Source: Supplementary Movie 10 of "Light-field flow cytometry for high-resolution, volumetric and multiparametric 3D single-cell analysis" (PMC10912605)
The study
The authors built an imaging flow cytometer that records cells carried through a microfluidic channel with a microlens array, and computes a 3D volume from single camera exposures. They test it on beads and several cell types.

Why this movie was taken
It is one of a series on human T lymphocyte (Jurkat) cells left untreated or given 1 µM staurosporine, a protein kinase inhibitor commonly used to induce apoptosis, for different times. Here the treatment was 30 min. Cells were then stained, fixed and imaged in flow, so movement in the movie is transport by the fluid. Magenta is mitochondria (MitoTracker Deep Red, 680-nm fluorescence); cyan is the nucleus (SYTO16, 516-nm fluorescence). There is one panel: a reconstructed volume in a wireframe box seen obliquely, with X, Y and Z axes. The printed clock runs from 0.000 to 0.080 s; the camera was run at 200 frames per second. Scale bar 32.5 µm (500 voxels).

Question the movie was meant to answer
What do the nucleus and mitochondria look like in 3D in flowing cells after this treatment, and how are they arranged relative to each other?

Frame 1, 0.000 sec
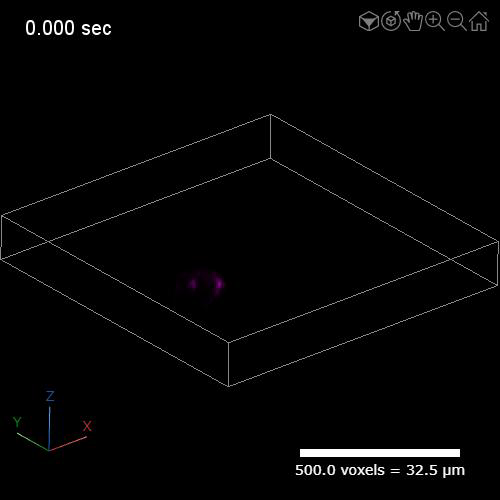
A Jurkat cell is a round T-lymphocyte-derived cell whose large nucleus leaves only a thin layer of cytoplasm, so its mitochondria are normally squeezed around the nucleus, often gathered more on one side. The mitochondria make ATP and hold cytochrome c. When staurosporine blocks many kinases at once, survival signalling fails; in other work, BAX and BAK then permeabilise the outer mitochondrial membrane, cytochrome c activates caspases, and the chromatin condenses and the nucleus breaks up. Thirty minutes is early in that sequence, so the experiment asks whether organelle arrangement has already shifted. MitoTracker Deep Red loads according to membrane potential and SYTO16 binds nucleic acid, but fixation has frozen both patterns, so any displacement will be flow carrying the cell.

One cell is detectable now, and its mitochondria form an incomplete shell about 9 µm across, with two stronger clusters on opposite sides of a dark centre. That hollow probably holds the nucleus, since mitochondria are excluded from it, but no SYTO16 signal is recorded here, so its shape cannot be judged. The mitochondrial faintness may reflect weak illumination or detection at this position as much as lost membrane potential, so this frame cannot show whether apoptosis has begun.

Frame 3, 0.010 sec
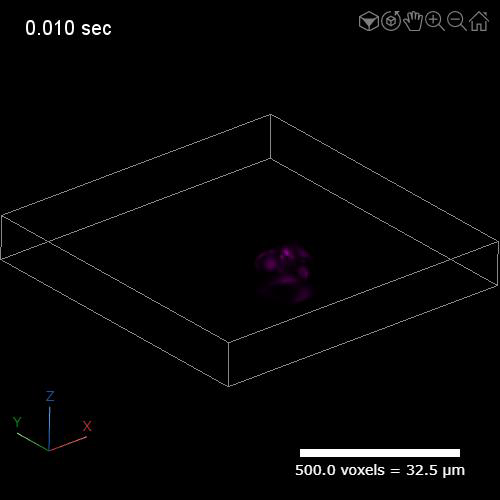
Flow is carrying what is probably one fixed cell along the channel, about 17 µm in 10 ms as projected, so the organelles are riding with the fluid. Its mitochondria now show as discrete clumps about 11-12 µm across, in an upper layer and a dimmer lower one. Midway, at 0.005 s, SYTO16 alone marked a smooth, rounded nucleus about 9 µm wide, with one intense spot near its top. This slightly smaller nucleus would fit inside the mitochondrial shell, as in a lymphocyte with thin cytoplasm.

The markers appear in alternate frames, so the missing nuclear signal at 0.000 s more likely reflects alternating excitation than weak detection. The nucleus shows no clear fragmentation. Its spot could be dense chromatin, but the dark gap below the upper cap is probably limited depth reconstruction rather than nuclear break-up. The changed mitochondrial pattern probably reflects rotation or uneven sampling, since fixed mitochondria cannot reorganise.

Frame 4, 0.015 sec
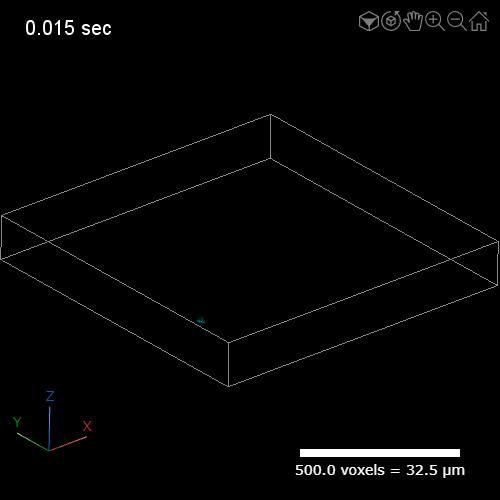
The nucleus cannot have broken up here: a fixed cell does not fragment in 5 ms, yet SYTO16 now marks only a speck about 2 µm wide, where 10 ms earlier it outlined a rounded 9 µm nucleus. The speck lies near the upstream edge of the volume, about 20 µm, as projected, behind the mitochondria of 5 ms ago. Flow carries cells only downstream, so this is a different object: probably the nucleus of a second cell just coming into view, of which only the front is reconstructed.

The first cell kept to one straight line along the flow from 0.000 to 0.010 s, so its nucleus and mitochondria still pair well. One more step would have left it inside the volume, yet it is gone, so the recording may leave out frames between cells, or its nucleus was not detected this time.

A free nucleic-acid-containing particle, such as debris or an apoptotic body, is also possible, but one speck cannot show which. With no MitoTracker signal in this frame, it says nothing about organelle arrangement after staurosporine.

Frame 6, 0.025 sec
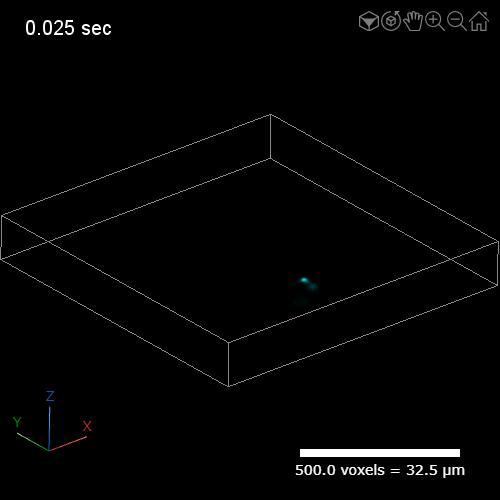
Flow is bringing the second fixed cell into the volume. MitoTracker appeared about 7-8 µm downstream of the speck at 0.020 s, and SYTO16 now lies about 15 µm further along the same line, so the three signals probably belong to one cell. Only the front of the nucleus was visible at first, which would explain the shorter first step.

The cell's mitochondria formed a clumpy, lopsided cap about 9-10 µm across, with a dim patch below. Its nucleus shows only one intense spot, a weaker neighbour and a faint deeper haze, much less than the 9 µm rounded nucleus seen earlier. The cell is now well inside the volume, in the region where the earlier nucleus and its mitochondria were recorded, so its position along the channel does not easily explain the weak signal. Compacted chromatin could produce this, as in staurosporine-treated cells elsewhere, but so could weak staining with only the densest chromatin reconstructed; untreated cells in the companion movie include one with similar isolated foci. The retained MitoTracker signal argues against complete loss of membrane potential before staining, but not against early apoptosis.

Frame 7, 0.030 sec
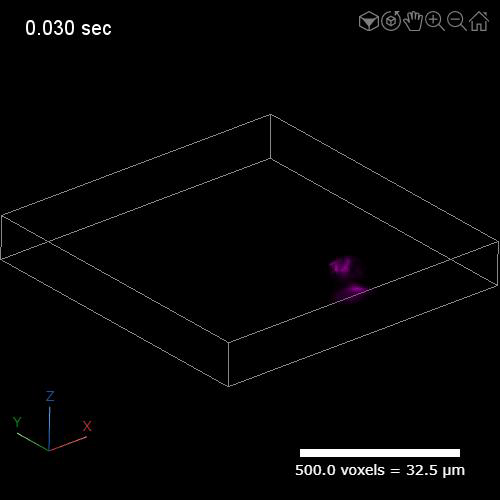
The fixed cell's mitochondria now appear as two clusters, one above the other, with a dark middle where a nucleus would be expected to crowd them into thin cytoplasm. That reading is weak, because the gap lies along depth and the same gap split the SYTO16-marked nucleus itself at 0.005 s. Other authors give this instrument a depth of field of about 4 µm, less than a whole cell (PMC13351718), so the gap is probably at least partly reconstruction. MitoTracker marks a streaky upper cluster and a smoother lower one, each about 6-7 µm wide, while SYTO16 is not shown in this alternate frame. Flow has carried the cell about 8-9 µm, as projected, since its nuclear signal 5 ms ago. That matches the first cell's pace and supports this being the same cell.

The lower cluster was only a dim patch at 0.020 s. Fixed mitochondria cannot have moved there or regained potential, so rotation or depth-dependent reconstruction probably revealed it, making the earlier "lopsided cap" weak evidence for mitochondrial polarisation. Carried forward by this step, the bright nuclear spot would fall near the upper cluster, not in the gap, so that spot probably does not represent the whole nucleus. Neither the gap nor the clustering demonstrates a staurosporine effect.

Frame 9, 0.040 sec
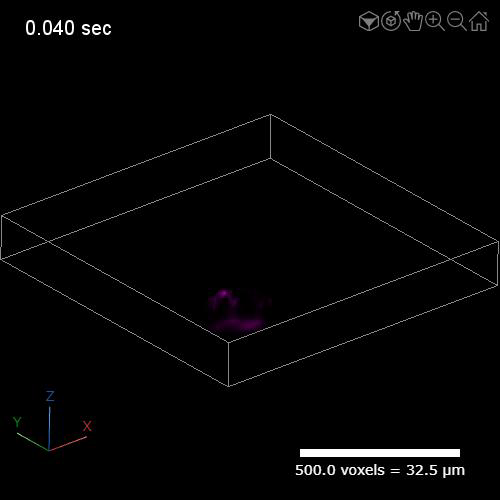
Flow is carrying one cell out of the volume and another in. At 0.035 s SYTO16 marked only faint specks spread over about 6 µm, some 13 µm, as projected, downstream of the mitochondria seen at 0.030 s and on the same flow line, so they are probably the same cell's nucleus about to leave. This cell's nucleus has now given only specks or foci at 0.015, 0.025 and 0.035 s while its mitochondria were readily seen, so its SYTO16 signal was consistently weak or patchy. Its chromatin may be compacted or it may simply have stained poorly, and the specks are too weak to call apoptotic fragments.

The mitochondria at 0.040 s belong to a new fixed cell, because they lie far upstream of both earlier signals, close to where the previous cell's mitochondria first appeared. MitoTracker traces an arch above, toward the upstream side, a band about 10 µm long below and a faint far wall, about 12 µm across in all, leaving a dark interior. An open shell like this is expected where a nucleus fills most of a lymphocyte. Limited reconstruction in depth could also hollow the middle, and SYTO16 is not recorded with it.

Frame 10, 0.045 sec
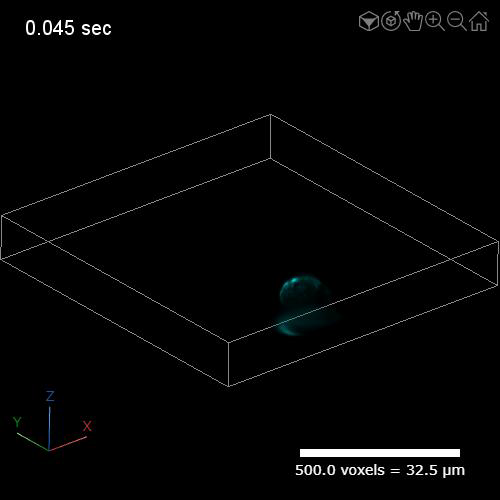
A largely intact, rounded nucleus is now visible, as expected if 30 min of staurosporine has not yet driven this cell to nuclear break-up. SYTO16 outlines a smooth upper dome about 10 µm wide, with a bright focus near its top, and a broader, hazier part below ending in a curved edge. These are probably the upper and lower surfaces of one nucleus, with the dim middle poorly reconstructed in depth. A lobed nucleus or two touching nuclei cannot be excluded.

The nuclear edge outshines its interior. Ring-like condensation under the envelope is an early apoptotic stage in other work, but healthy cells also keep heterochromatin there (PMC10649103), untreated nuclei in the companion movie have bright upper edges too, and volume rendering can exaggerate surfaces, so this is not evidence of condensation.

The nucleus lies about 12-13 µm downstream of the mitochondria seen 5 ms ago, close to the flow line and about one flow step, so it probably belongs to the cell that entered at 0.040 s. The two organelles are never recorded together, so the pairing remains an inference.

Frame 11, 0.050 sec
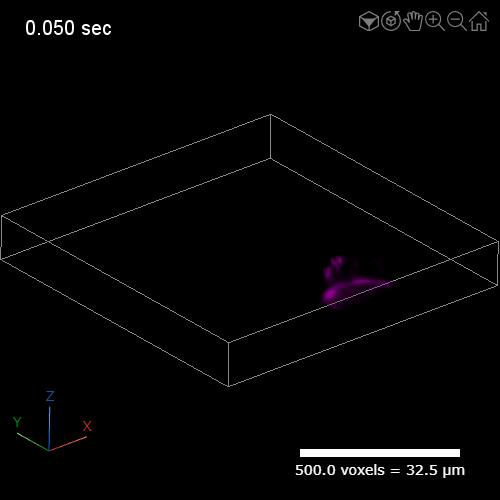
Flow is probably carrying the cell whose nucleus was just seen, showing its mitochondria for a second time. MitoTracker appears about 11 µm farther along X, a step within the range of earlier 5 ms steps, and the signals at 0.040, 0.045 and 0.050 s follow nearly one line. I would therefore pair these two organelles fairly confidently, though still not with certainty.

The mitochondria sit mostly along one side of the cell: small granules form an upper cluster about 4 µm across, and a smooth, curved band about 14 µm long lies below, brightest at its upstream end. The upper cluster is on the upstream side, as the arch was at 0.040 s, so some of this unevenness probably belongs to the cell. Carried forward by this step, the rounded nuclear dome would fall beside the upper cluster and above the band, as expected if mitochondria are confined to the thin cytoplasm around a large nucleus. The downstream side shows almost none.

Lymphocytes can gather mitochondria on one side without dying, and poor depth reconstruction probably stretches the band, so neither feature demonstrates a staurosporine effect. The retained MitoTracker signal and rounded nucleus, if paired, fit a cell not yet in late apoptosis.

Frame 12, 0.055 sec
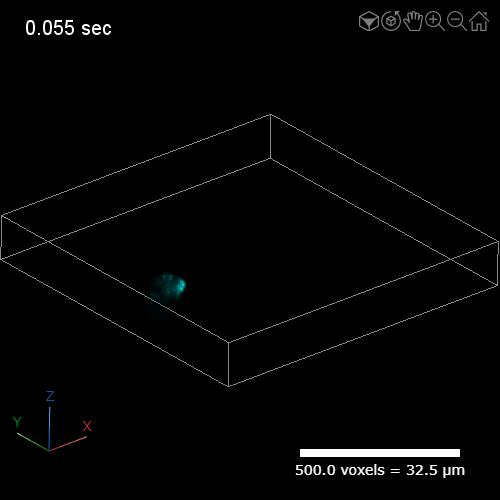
Flow has brought a different fixed cell into the volume: its nucleus lies about 35-38 µm upstream of the mitochondria seen 5 ms ago, several flow steps in the wrong direction. The earlier cell leaves no SYTO16 signal one step farther on, where its nucleus should still lie inside the box. The first cell vanished in the same way after 0.010 s, so frames are probably left out between cells, and this absence does not undo the pairing I favoured at 0.050 s.

The new nucleus is compact, about 7 µm wide, and grainier than the smooth dome at 0.045 s. SYTO16 marks many small foci and a brighter patch about 2-3 µm across at its downstream edge, with faint haze below. The foci are probably dense chromatin or RNA-rich nucleoli, since SYTO16 binds both DNA and RNA. Patchy condensation could look like this early in apoptosis, but uneven illumination near the entrance could brighten the leading side. No separate nuclear fragments are visible, so this cell also shows no clear late apoptosis.

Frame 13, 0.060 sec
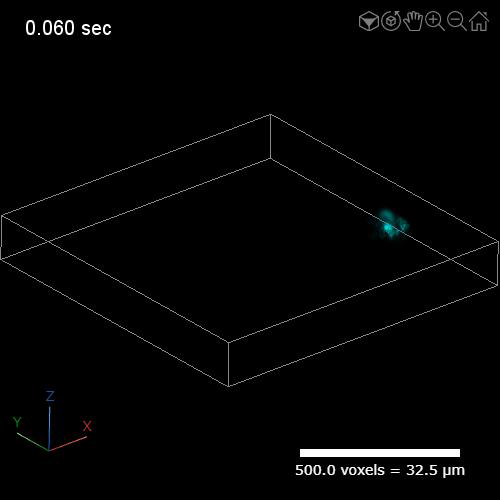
A different fixed nucleus is probably in view now, because it lies about 46 µm downstream, as projected, from the nucleus of 5 ms ago, roughly four times the usual flow step. If it instead belongs to the cell whose mitochondria appeared at 0.050 s, it has advanced less than two normal steps would predict and lies well to the side of that cell's line, so that link is unlikely.

This nucleus is the most irregular so far. SYTO16 marks a smooth lobe about 3 µm wide, an intense central focus and a smaller lobe on the downstream side, together about 7-8 µm across. Chromatin condensation with nuclear budding could produce this after staurosporine, but Jurkat nuclei are often naturally indented, and uneven reconstruction can split one nucleus. The lobes still touch, unlike the separate bodies of some nuclei in the companion movie of 300 min treatment, so fragmentation is not established.

SYTO16 appears in two consecutive frames, but within each cell's passage the labels have alternated, and the repeat comes with a change of cell. Frames have therefore probably been left out here. The missing MitoTracker signal needs no other explanation and does not suggest depolarised mitochondria.

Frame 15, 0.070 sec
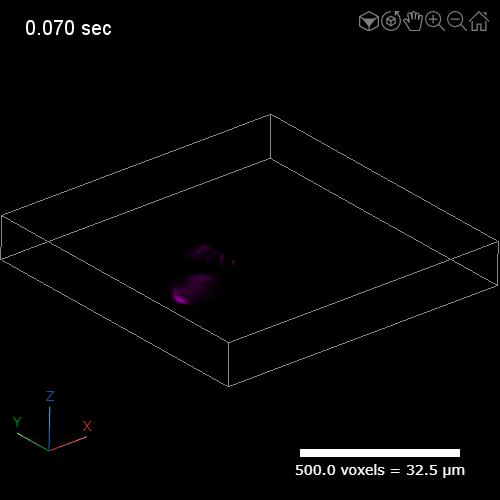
Flow is bringing new fixed cells into the volume, and the current one still has polarised-enough mitochondria at staining to have retained MitoTracker. At 0.065 s the label showed only two specks and a faint arch about 6-7 µm wide near the entrance, far upstream of the irregular nucleus, so those mitochondria probably belong to another cell. The stronger mitochondria now lie about 11 µm away, close to one flow step, but displaced largely across X rather than along it. They may therefore mark a further cell rather than the same one entering more fully.

These mitochondria form a granular upper cluster and a smoother lower one, each about 9-10 µm wide, with a dark gap that could be part of the nucleus's space. SYTO16 is absent, so this is untested. The same granular-above, smooth-below pattern occurred at 0.050 s, suggesting that depth-dependent reconstruction shapes it as much as biology. The bright end of the lower cluster is compatible with local mitochondrial crowding, but does not demonstrate a staurosporine effect.

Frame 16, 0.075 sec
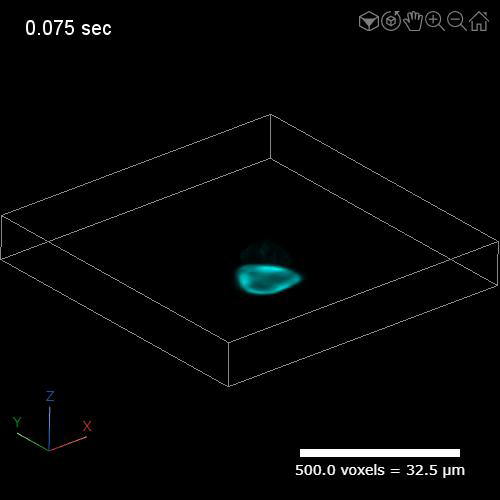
The cell in view has a nucleus that is still one piece, with no sign of the break-up that marks late apoptosis. SYTO16 traces a smooth, closed teardrop about 13 µm long, with a faint dome above. The oblique view flattens horizontal outlines by about half, so this is probably a section through a fairly round nucleus. Its width is generous for a Jurkat nucleus, so blur or SYTO16 bound to cytoplasmic RNA may enlarge it.

The bright rim is sharper than at 0.045 s. Alone it could be peripheral heterochromatin or early condensation under the envelope, but an untreated cell in the companion movie shows nearly the same picture: a tapered outline about 13 µm long, a brighter edge and a faint dome above. The rim and the teardrop shape therefore probably come from normal nuclear structure and reconstruction, not from staurosporine.

The nucleus lies 11-15 µm downstream of the mitochondria seen 5 ms ago, about one flow step, so they probably share a cell. Carried forward, the brightest mitochondria would fall near the blunt upstream end, consistent with crowding on one side. Both organelles split into upper and lower parts, which strengthens the case that depth reconstruction creates that gap.

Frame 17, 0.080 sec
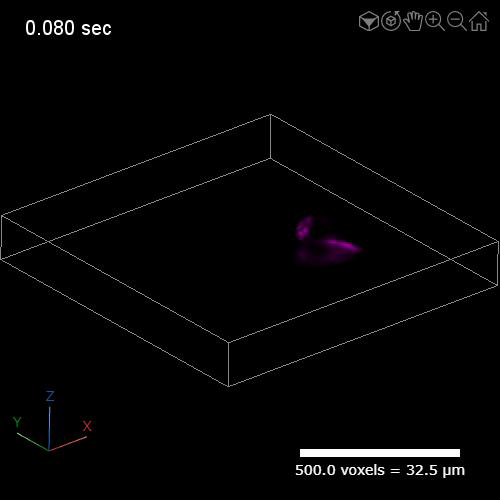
Flow has probably carried the same fixed cell one step on, now showing its mitochondria: MitoTracker lies about 14 µm farther along X from the nucleus of 5 ms ago, the same distance as the step before. Mitochondria, nucleus and mitochondria at 0.070, 0.075 and 0.080 s thus follow nearly one line, and this supports the pairing better than shape does. The lower mitochondrial signal repeats the nucleus's tapered outline, about 13 µm long, but the lower signals of the cell at 0.045 and 0.050 s, and nuclei in untreated cells, taper downstream too. That taper is probably produced by reconstruction.

The mitochondria are unevenly distributed, with a granular upstream cluster about 3 µm wide and 5 µm tall, a brighter band about 7 µm long along the far side toward the tapered tip, and dim signal between. A nucleus occupying that dim middle would fit a lymphocyte's thin cytoplasm. However, the matching outlines leave little room outside the nucleus, so reconstruction, or SYTO16 bound to cytoplasmic RNA, probably enlarged it.

The strong downstream band weakens my earlier suggestion of crowding at the blunt upstream end. Retained MitoTracker and an unbroken nucleus argue against late apoptosis in this cell. Uneven mitochondria also occur in untreated cells, so nothing here shows that staurosporine has begun to act.

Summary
Jurkat cells carry a large nucleus in thin cytoplasm, which confines their mitochondria to the nuclear periphery. In other work, staurosporine leads to outer mitochondrial membrane permeabilisation, caspase activation, chromatin condensation and nuclear break-up. These cells were fixed after 30 min of treatment, so the 80 ms shown here contain transport and sampling of several cells, not progress of apoptosis. Flow carries each cell downstream at roughly 2-3 mm/s, and its mitochondria and nucleus appear in alternate frames.

The first cell (0.000-0.010 s) had a shell of mitochondria and a rounded nucleus about 9 µm wide. A second (0.015-0.035 s) had clumped mitochondria but only specks or foci of SYTO16 in all three nuclear frames. A third (0.040-0.050 s) combined a smooth, rounded nucleus with lopsided mitochondria. Grainy and then lobed nuclei, probably from different cells, followed at 0.055 and 0.060 s, and isolated mitochondria at 0.065 s. The last cell (0.070-0.080 s) had a smooth, unbroken nucleus between two views of its mitochondria. No cell showed clear nuclear fragmentation.

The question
The movie answers this partly. Nuclei range from smooth and rounded (0.005, 0.045, 0.075 s) to grainy or lobed (0.055, 0.060 s), and one gives only foci. Mitochondria form clumps, bands or incomplete shells around dark interiors (0.000, 0.030, 0.040, 0.080 s), as expected if they surround a nucleus. Their relative arrangement is inferred, because no frame shows both labels together. Four runs of signals follow the flow line in steps of about 6-15 µm, as projected, which supports pairing the organelles within each run, but their relative position is known only to within the uncertainty of a flow step. Frames are probably left out between cells. Poor depth reconstruction probably splits or stretches both organelles: other authors give this instrument a depth of field of about 4 µm, less than a whole cell (PMC13351718). Untreated cells in the companion movie show similar bright-edged tapered nuclei, isolated foci and uneven mitochondria, whereas some nuclei after 300 min are split into separate bodies. These few cells therefore reveal no clear 30-min effect, though they cannot exclude a small one.

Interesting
First, nuclear shape differs between cells, from the smooth dome at 0.045 s to the touching lobes at 0.060 s. This could mean cells enter apoptosis at different times, or simply natural Jurkat nuclear indentation. Confidence is moderate that shapes differ and low that staurosporine caused it. Lobulation could be scored in many treated and untreated cells, with cleaved caspase-3 and lamin staining.

Second, mitochondria are often uneven around the cell (0.050, 0.080 s), and in the third cell the upper cluster lies upstream in both views (0.040, 0.050 s). This could reflect ordinary lymphocyte polarity, or altered cytoskeletal positioning after kinase inhibition. Confidence in real asymmetry is moderate, and in a drug effect low because untreated cells show it too. Confocal imaging of the same preparation, with centrosome and microtubule markers, would test it.

Third, the second cell gave only SYTO16 foci in three successive nuclear frames while its mitochondria stayed readily visible, and other nuclei have bright edges and foci (0.045, 0.075 s). This could be compacted or peripheral chromatin, RNA or poor staining, and rendering may exaggerate it. Confidence in condensation is low, since untreated cells show both patterns. RNase treatment, a DNA-specific dye and caspase inhibition could separate these.

